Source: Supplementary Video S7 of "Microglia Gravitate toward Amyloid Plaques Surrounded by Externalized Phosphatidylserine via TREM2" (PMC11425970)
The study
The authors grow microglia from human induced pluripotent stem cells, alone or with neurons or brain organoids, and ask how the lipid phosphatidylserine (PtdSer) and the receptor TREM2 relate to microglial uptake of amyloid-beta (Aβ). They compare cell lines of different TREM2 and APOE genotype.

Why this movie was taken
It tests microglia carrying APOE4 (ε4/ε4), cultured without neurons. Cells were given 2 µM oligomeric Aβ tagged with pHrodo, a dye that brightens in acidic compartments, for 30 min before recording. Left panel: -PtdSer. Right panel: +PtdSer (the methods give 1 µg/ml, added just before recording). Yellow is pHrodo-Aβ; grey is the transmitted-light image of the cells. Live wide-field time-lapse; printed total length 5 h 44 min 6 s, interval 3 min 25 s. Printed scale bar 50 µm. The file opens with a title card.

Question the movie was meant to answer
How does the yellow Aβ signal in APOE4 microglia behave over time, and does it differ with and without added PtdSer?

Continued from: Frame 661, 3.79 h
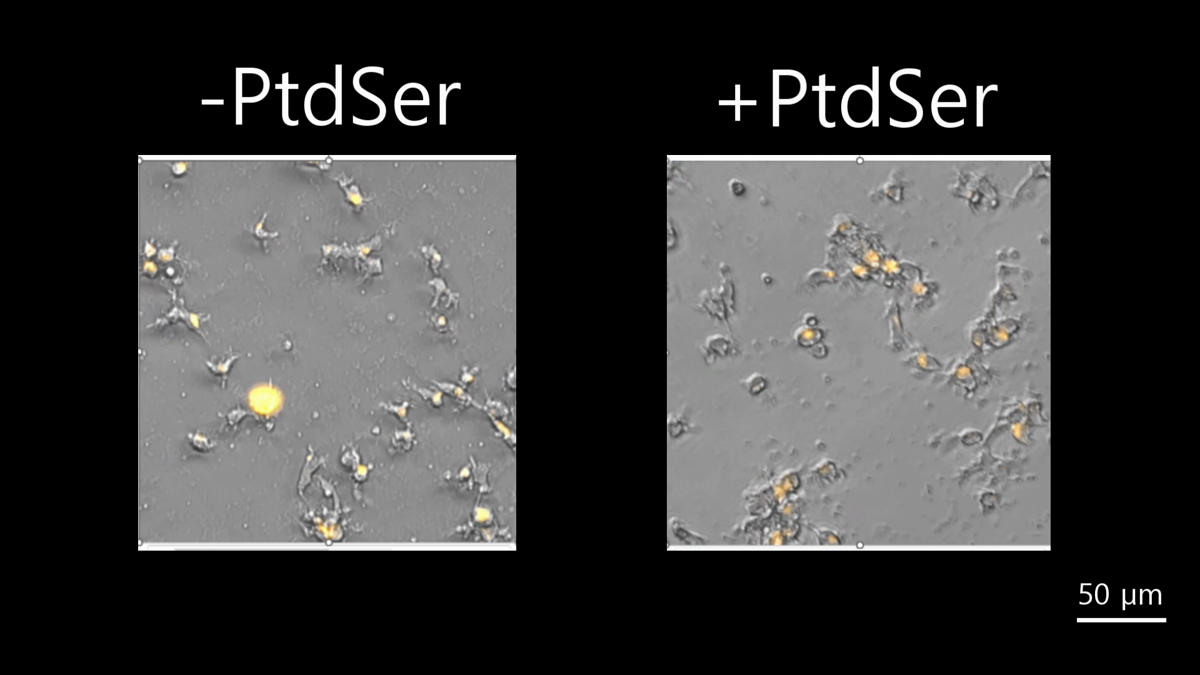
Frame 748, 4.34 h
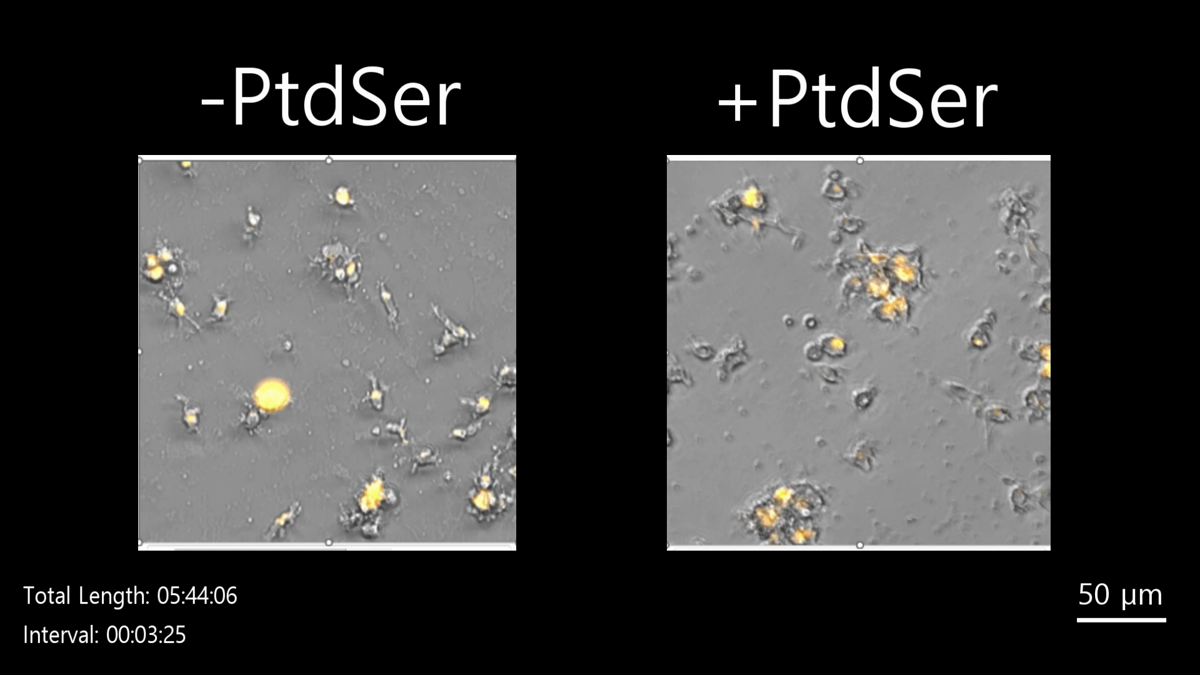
APOE4 microglia in both cultures are still filling acidic compartments with Aβ, and loaded cells are now gathering, which concentrates pHrodo signal in clusters. With PtdSer, cells from the nearby chain bring their spots into the central cluster, so its brightening is partly recruitment rather than new uptake. A strongly loaded cell enters from the upper left edge and crawls about 40 µm inward, where an elongated cell trailing a long thin process joins it. Strong loading therefore doesn't prevent migration. Leaving aside the very bright cell, signal with the lipid now fills a slightly larger share of the cell-covered area (about 9% against 7%). This lead partly reflects the arriving cell, and possibly display differences, so it is not a clear boost.

Without PtdSer, the dark round cell becomes smooth and distinct again, so the earlier contact had not engulfed it. Several loaded cells then converge and press around it, but it stays visible as a dark body at the flank of their compact, bright cluster. This is close contact or partial overlap, with no engulfment shown. A lone cell at lower left brightens as it rounds, then dims as it spreads, so shape also affects apparent loading. The large bright cell persists, its attached neighbour still without obvious signal.

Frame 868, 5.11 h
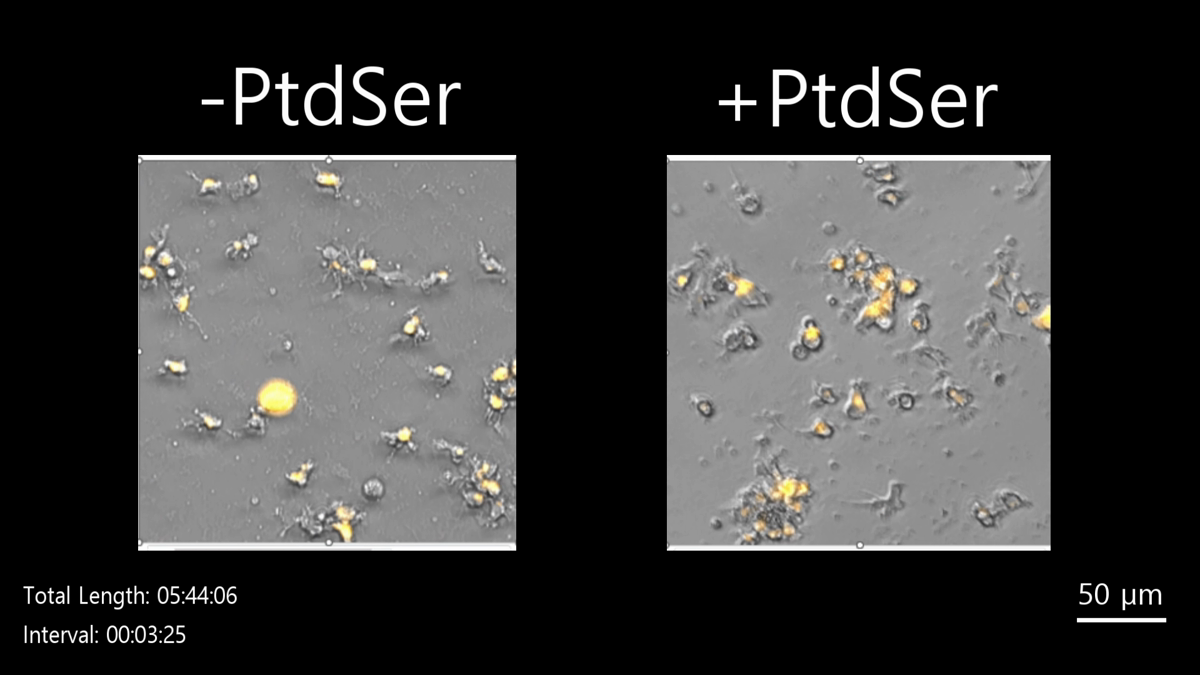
APOE4 microglia in both cultures keep their acidified Aβ while clusters partly break up, so motile cells spread the cargo around. With PtdSer, a loaded cell leaves the underside of the central cluster and crawls about 40 µm in roughly 25 minutes. Its pHrodo spot travels with it, looking diffuse while the cell is stretched and brighter once it rounds, another sign that shape affects apparent loading. The strongly loaded cell near the upper left also crawls on and joins darker cells. A round, bright cell stays almost still among small round bodies; a thin strand briefly links it to a neighbour, without visible cargo transfer.

Without PtdSer, loaded cells briefly cover the dark round cell, which then re-emerges smooth and isolated, so this too was overlap or contact rather than engulfment. Many separate cells carry compact spots, and the large bright cell persists.

Aside from that cell, signal with the lipid now fills a similar or somewhat larger share of the cell-covered area (about 10–12% against 9%). A modest PtdSer effect can't be ruled out, but redistribution and display settings could give the same lead, so no clear boost is shown.

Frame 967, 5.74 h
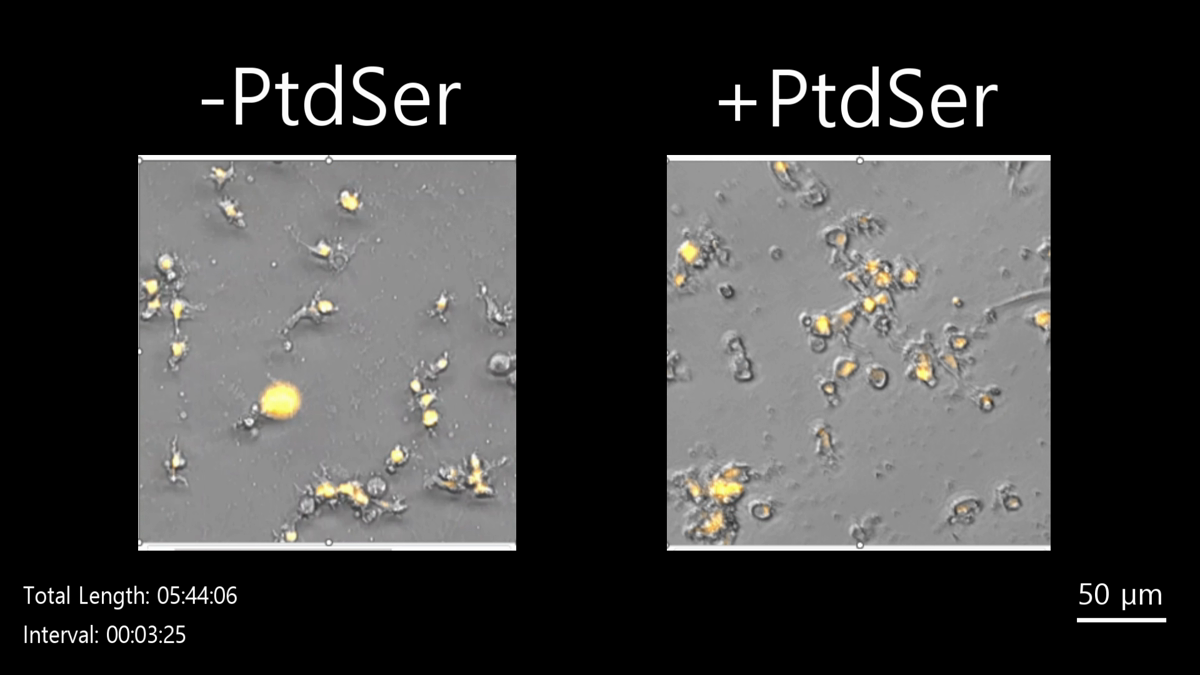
Motile APOE4 microglia end the recording loaded in both cultures, and visible acidified Aβ has largely levelled off rather than falling. Uptake may now be roughly balanced by loss, or the supply or cell capacity may be limiting; the movie can't separate these. With PtdSer, another loaded cell stretches out of the central cluster, travels roughly 25 µm to touch the nearly still bright cell, then moves on; both keep their signal, so there is no obvious cargo transfer. The strongly loaded cell at upper left reverses toward the edge, its signal spread while stretched and compact once rounded. The lower clump's brightening may partly reflect packing. These cells finally freeze two images before the other culture stops, so this is held playback.

Without PtdSer, loaded cells line up along the dark round cell, which remains distinct and still isn't visibly engulfed. The large bright cell persists.

Aside from that cell, signal fills about a tenth of the cell-covered area in both cultures. PtdSer therefore gives no clear lasting boost, which is compatible with the authors' claim. It may be that APOE4 cells don't turn this cue into extra uptake, but one field per condition, with possibly different display settings, can't exclude a modest effect or identify TREM2's role.

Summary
Human APOE4 microglia take up oligomeric Aβ and pass it into acidifying endosomes and lysosomes, where pHrodo brightens. At first (0.08–0.82 h) the cells crawl, cluster and separate with no visible signal. By 1.54–1.68 h, without PtdSer, one round cell and a smaller neighbour are bright while most cells stay dark; with PtdSer there are only faint points. From 2.40 h signal appears in more cells of both cultures. By 3.79 h many hold compact spots, probably clustered endolysosomes, so acidified Aβ accumulates gradually.

From 4.34 h loaded cells converge, disperse and carry their spots with them, so local brightening partly reflects recruitment. Their signal also looks brighter when they round up than when they stretch. After about 5 h visible signal largely levels off in both cultures, with no obvious clearance; continued uptake could mask degradation. The two playbacks run at the same pace, the PtdSer culture about 7 min ahead. Counting recorded images, the labels overstate elapsed time by up to about 0.5 h early and 0.2 h at the end.

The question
The movie answers this partly. pHrodo-Aβ signal rises from undetectable to widespread compact spots in APOE4 microglia in both cultures. Leaving aside one very bright cell without PtdSer, and matching times, signal fills less of the cell-covered area with PtdSer at 3.14 h (about 3% against 4%). It is equal at 3.79 h (5%), somewhat ahead at 4.34–5.11 h (9% against 7%, then 12% against 9%), and similar at 5.74 h (11% against 10%). Added PtdSer therefore gives no clear lasting boost, which is compatible with the authors' title.

The evidence is limited to one field per condition, with possibly different display settings and optics. The PtdSer field has more cell-covered area, and a strongly loaded cell enters it, so total signal would mislead. A modest effect in either direction remains possible. pHrodo also cannot separate uptake from acidification or degradation, and no other genotype is shown, so neither APOE4 dependence nor TREM2 involvement is tested.

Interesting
First, one cell without PtdSer crawls, rounds up, then brightens early and barely moves afterwards. Its glow widens from about 12 µm at 1.68 h to 24 µm at 5.74 h. It could be dying, swollen and overloaded. The order is fairly clear, but the swelling is uncertain, because its neighbour merged with it and glare enlarges bright objects. Viability and membrane-integrity dyes with a pH-insensitive Aβ label would test this.

Second, a smooth, dark round cell is repeatedly contacted, displaced and briefly covered by loaded microglia but remains distinct at 5.74 h. It may lack eat-me signals, or its neighbours may engulf poorly. Its survival as a separate body is fairly clear, the cause unknown. Annexin V staining and addition of labelled apoptotic cells would help.

Third, loading per cell area seems to lag modestly with PtdSer up to 3.14 h, then catches up. Signal points become numerous at similar times in both cultures, and the 7 min playback offset cannot explain the lag, since the PtdSer culture runs ahead. PtdSer might compete for receptors or slow endosome maturation, but field-to-field variation or display settings could also explain it, so confidence is low. Synchronised replicates with PtdSer doses, control lipids and dual-labelled Aβ would test it.

